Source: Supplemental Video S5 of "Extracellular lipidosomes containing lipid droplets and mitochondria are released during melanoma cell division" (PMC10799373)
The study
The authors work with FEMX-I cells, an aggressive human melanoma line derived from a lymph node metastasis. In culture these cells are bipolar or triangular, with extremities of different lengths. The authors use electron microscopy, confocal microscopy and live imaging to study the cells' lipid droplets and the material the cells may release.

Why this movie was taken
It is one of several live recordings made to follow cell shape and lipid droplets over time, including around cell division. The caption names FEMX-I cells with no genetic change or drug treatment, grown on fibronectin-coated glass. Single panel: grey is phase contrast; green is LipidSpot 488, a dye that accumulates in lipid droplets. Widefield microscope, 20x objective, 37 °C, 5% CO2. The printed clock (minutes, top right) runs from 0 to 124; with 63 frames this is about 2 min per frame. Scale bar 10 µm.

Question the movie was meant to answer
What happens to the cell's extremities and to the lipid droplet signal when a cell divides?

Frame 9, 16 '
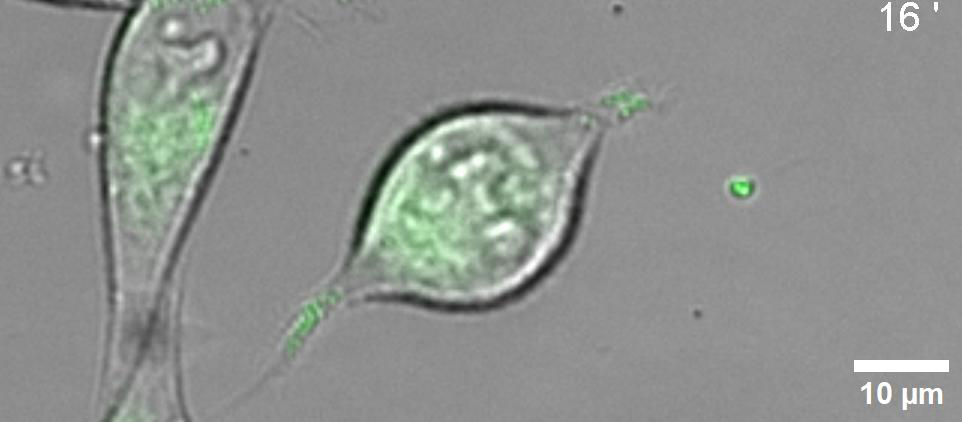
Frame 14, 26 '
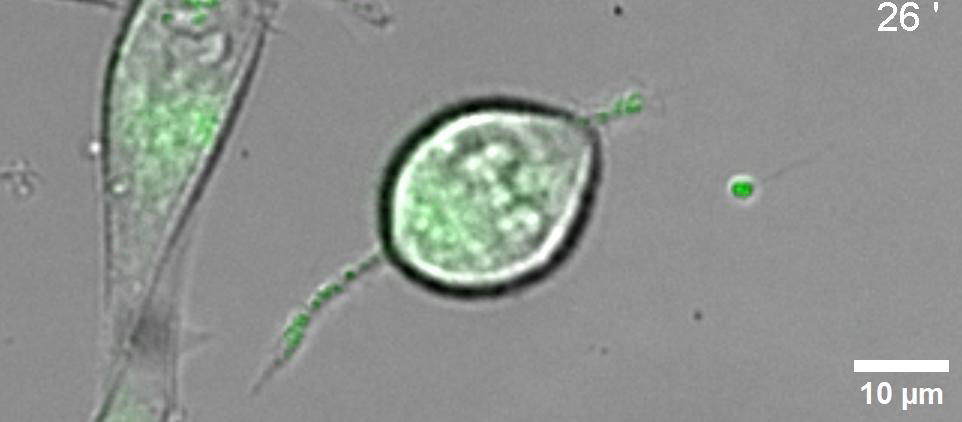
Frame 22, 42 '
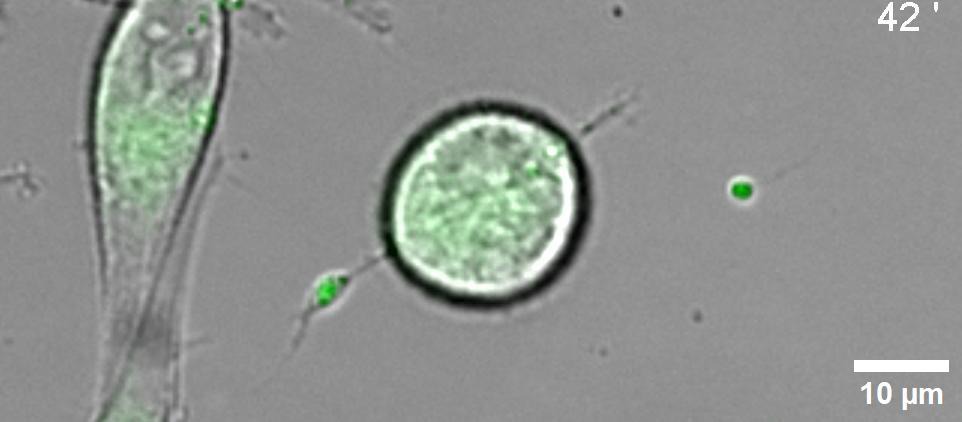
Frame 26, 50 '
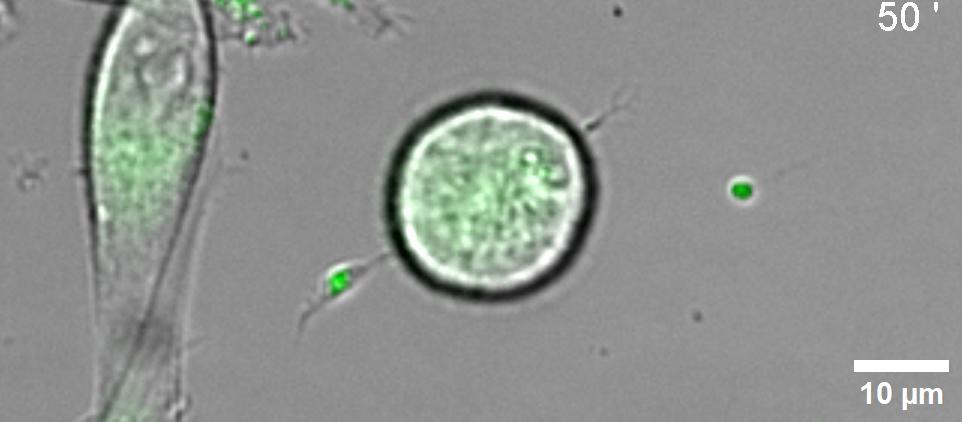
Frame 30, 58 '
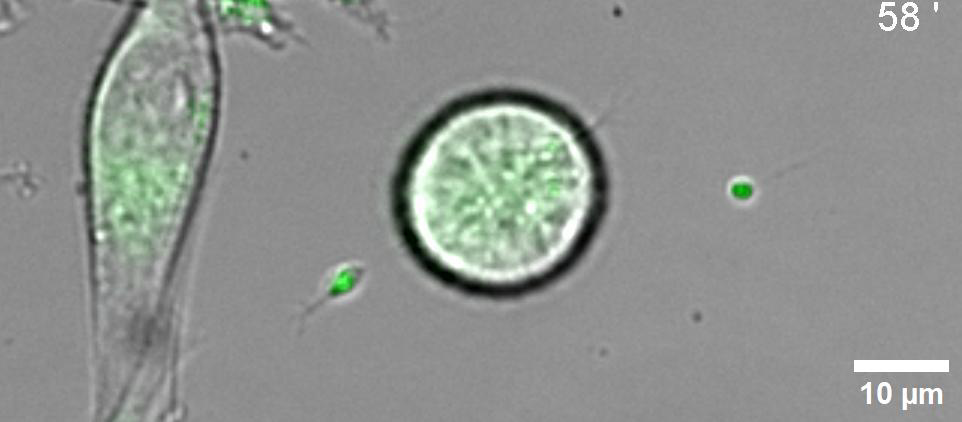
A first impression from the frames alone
One extremity's lipid is recovered in minutes while the other's creeps and is lost. Seen: the shorter tip's droplet lump enters the body by 36 min and leaves a nearly lipid-free fibre. The longer one moves only about 1.5 µm inward between 42 and 50 min and is then cut off. Both share one cytoplasm and one cell-cycle state, so a local property must decide. Inference: neck length and calibre, adhesion strength, or lump size relative to the neck could act as a threshold between salvage and shedding. The long neck was the one already stretched into a thin beaded tether by 24-26 min.

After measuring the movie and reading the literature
Dividing melanoma cell keeps one tip, sheds another
As one melanoma cell rounded up to divide, it pulled the fat droplets of one tip back inside within about 12 minutes, while those of the opposite tip were stretched between two threads and left outside when the thread to the cell gave way.

First, what failed. The tests that would show what decides a tip's fate (adhesion imaging, cutting a thread, many cells) cannot be run on these movies, and only one native tip is seen to be lost. A rule that I favoured, that a tip is salvaged when its outer thread fails first, held in only 1 of 5 recoveries that could be scored. It is not kept.

The observation itself holds. A melanoma cell entering division draws in the arms it used for attachment. Here both arms ended in a packet of lipid droplets. The upper-right packet was wholly inside by 38 min: green outside the body fell from 31,500 to 73 units in 4 min, leaving a nearly lipid-free fibre. The lower-left packet moved 1.6 µm inward between 42 and 50 min, 1.9 µm by 58 min, and was then cut off. A reference particle was steady, so this is not drift.

Tracking adds a detail. The packet then sprang back 1.7 µm in 4 min, undoing about 90% of its inward movement. Its thread to the cell had faded to background by 56-58 min while its outer thread was still plain. I infer that it was stretched between two anchors rather than slowly salvaged. Tension was not measured, and the separation time is uncertain by a few minutes.

The first reader proposed neck length or calibre, adhesion, or packet size. Length alone is contradicted: in S4 a packet on a beaded neck of about 30 µm was recovered, against 8-9 µm for the lost one; in S11, a CD133-deficient cell, the longest process was retrieved while a shorter one left a body behind (by eye). Packet size fails between cells, although within this cell the lost packet was larger. Neck widths overlap near the optical limit. Adhesion and chance remain open, so 'a local property must decide' goes beyond the evidence.

The source paper states that processes can be reabsorbed or fail to retract, and its Fig. 4B shows this very cell with an arrow on the recovered tip and an arrowhead on the lost one. It suggests roles for integrins, matrix and nestin. I found no kinetics, recoil or order of breakage there. Published work on residual integrin adhesions in mitotic retraction fibres gives a ready framework. The core is already published; the recoil and the evidence against a length rule are modest additions from few events.

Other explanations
1. Neck length, or prior stretching into a thin beaded tether, as sole threshold: 10%. For: in the main movie the longer tip is lost. Against: a beaded S4 tether about 30 µm long at 64 min (body edge x=552, lump x=840.5) was recovered, versus about 8-9 µm for the lost lump; in S11 the longest process (about 40 µm by eye) was recovered and a shorter one (about 27 µm by eye) lost (CD133-deficient).
2. Neck calibre: 15%. For: cannot be excluded at this resolution. Against: widths overlap, 0.46-0.84 µm main (30-54 min), 0.56-0.83 µm S4.
3. Lump size relative to neck: 10%. For: lost lump 1.4x larger than its sibling. Against: recovered lumps were as large or larger, S4 right 4.9, S4 left 9.5, S3 right over 20 µm2 (exposures and thresholds differ, S3 clipped).
4. Adhesion strength of the tip: 40% as upstream cause; untested. For: the outer tail outlasts the neck; fixed cells show alphaV/beta3 clusters at extremities (Fig. 7E-F). Against: in 4 recoveries an attached-looking fibre did not prevent salvage.
5. Chance neck rupture: 35%; untested. With one native loss, 'a local property must decide' is too strong.
6. Focus, drift or bleaching artefact: under 3%; reference particle steady, phase and green agree.
Percentages for 1-5 overlap and are judgements.

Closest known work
PMC10799373 (source; opened): same cell, same loss and recovery, Fig. 4B. Left as new: tracking, recoil, neck fading before tail, and the counter-examples to a length rule.
PMC9106588 (opened, passages): nearest outside paper; focal adhesions disassemble at mitotic entry through kindlin degradation, and small remaining integrin adhesions in retraction fibres secure attachment. Same: rounding against residual anchorage. Differs: HeLa cells and fibroblasts; passages read do not treat organelle-filled tips or shedding.
PMC10104879 (abstract only): mitotic cells reduce adhesion to matrix and do not reinforce newly bound integrins. Differs: no tip salvage or shedding.
PMC11473597 and PMC7617726 (abstracts only): migrasomes form on retraction fibres and are released. Differs: they swell on fibres of migrating cells rather than being a lipid-filled tip at mitosis.
PMC5290330 (abstract only): neuroepithelial cells retract their basal process in mitosis, radial glia retain it. Differs: contrast between cell types, no release.

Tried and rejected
Rejected: 'which thread fails first decides' as a general rule. A new measurement found S3 right's outer tail still above background (14-27 against 10-13) up to 64 min, when the lump reached the body; with three other recoveries showing an attached-looking fibre, the rule holds in 1 of 5 scorable recoveries. From 66 min in S3 tail and background cannot be separated.
Rejected: neck length and lump size as sole thresholds (see rivals).
Technical: body segmentation was unstable before about 26 min and not used there. Automatic body radius failed in some frames (near 3-5 or 12 µm), as in S4; only consistent values are used. The dark speck drift reference failed, so the green particle was used; its position in a check was cut by the window, so a check is cited. Tracking at threshold 60 failed at the first seed, redone at 50. The green rise inside the body sector starts at 24 min, before entry, and rises with rounding, so it is not used as proof of recovery. Total green around the cell fell after about 58 min, during rounding. S11 lengths are by eye; the blob detection was inconsistent and is not used.
Four literature searches on process retraction, shedding and rupture and one on lipidosomes found no paper comparing two tips of one mitotic cell; limited to open titles and abstracts.

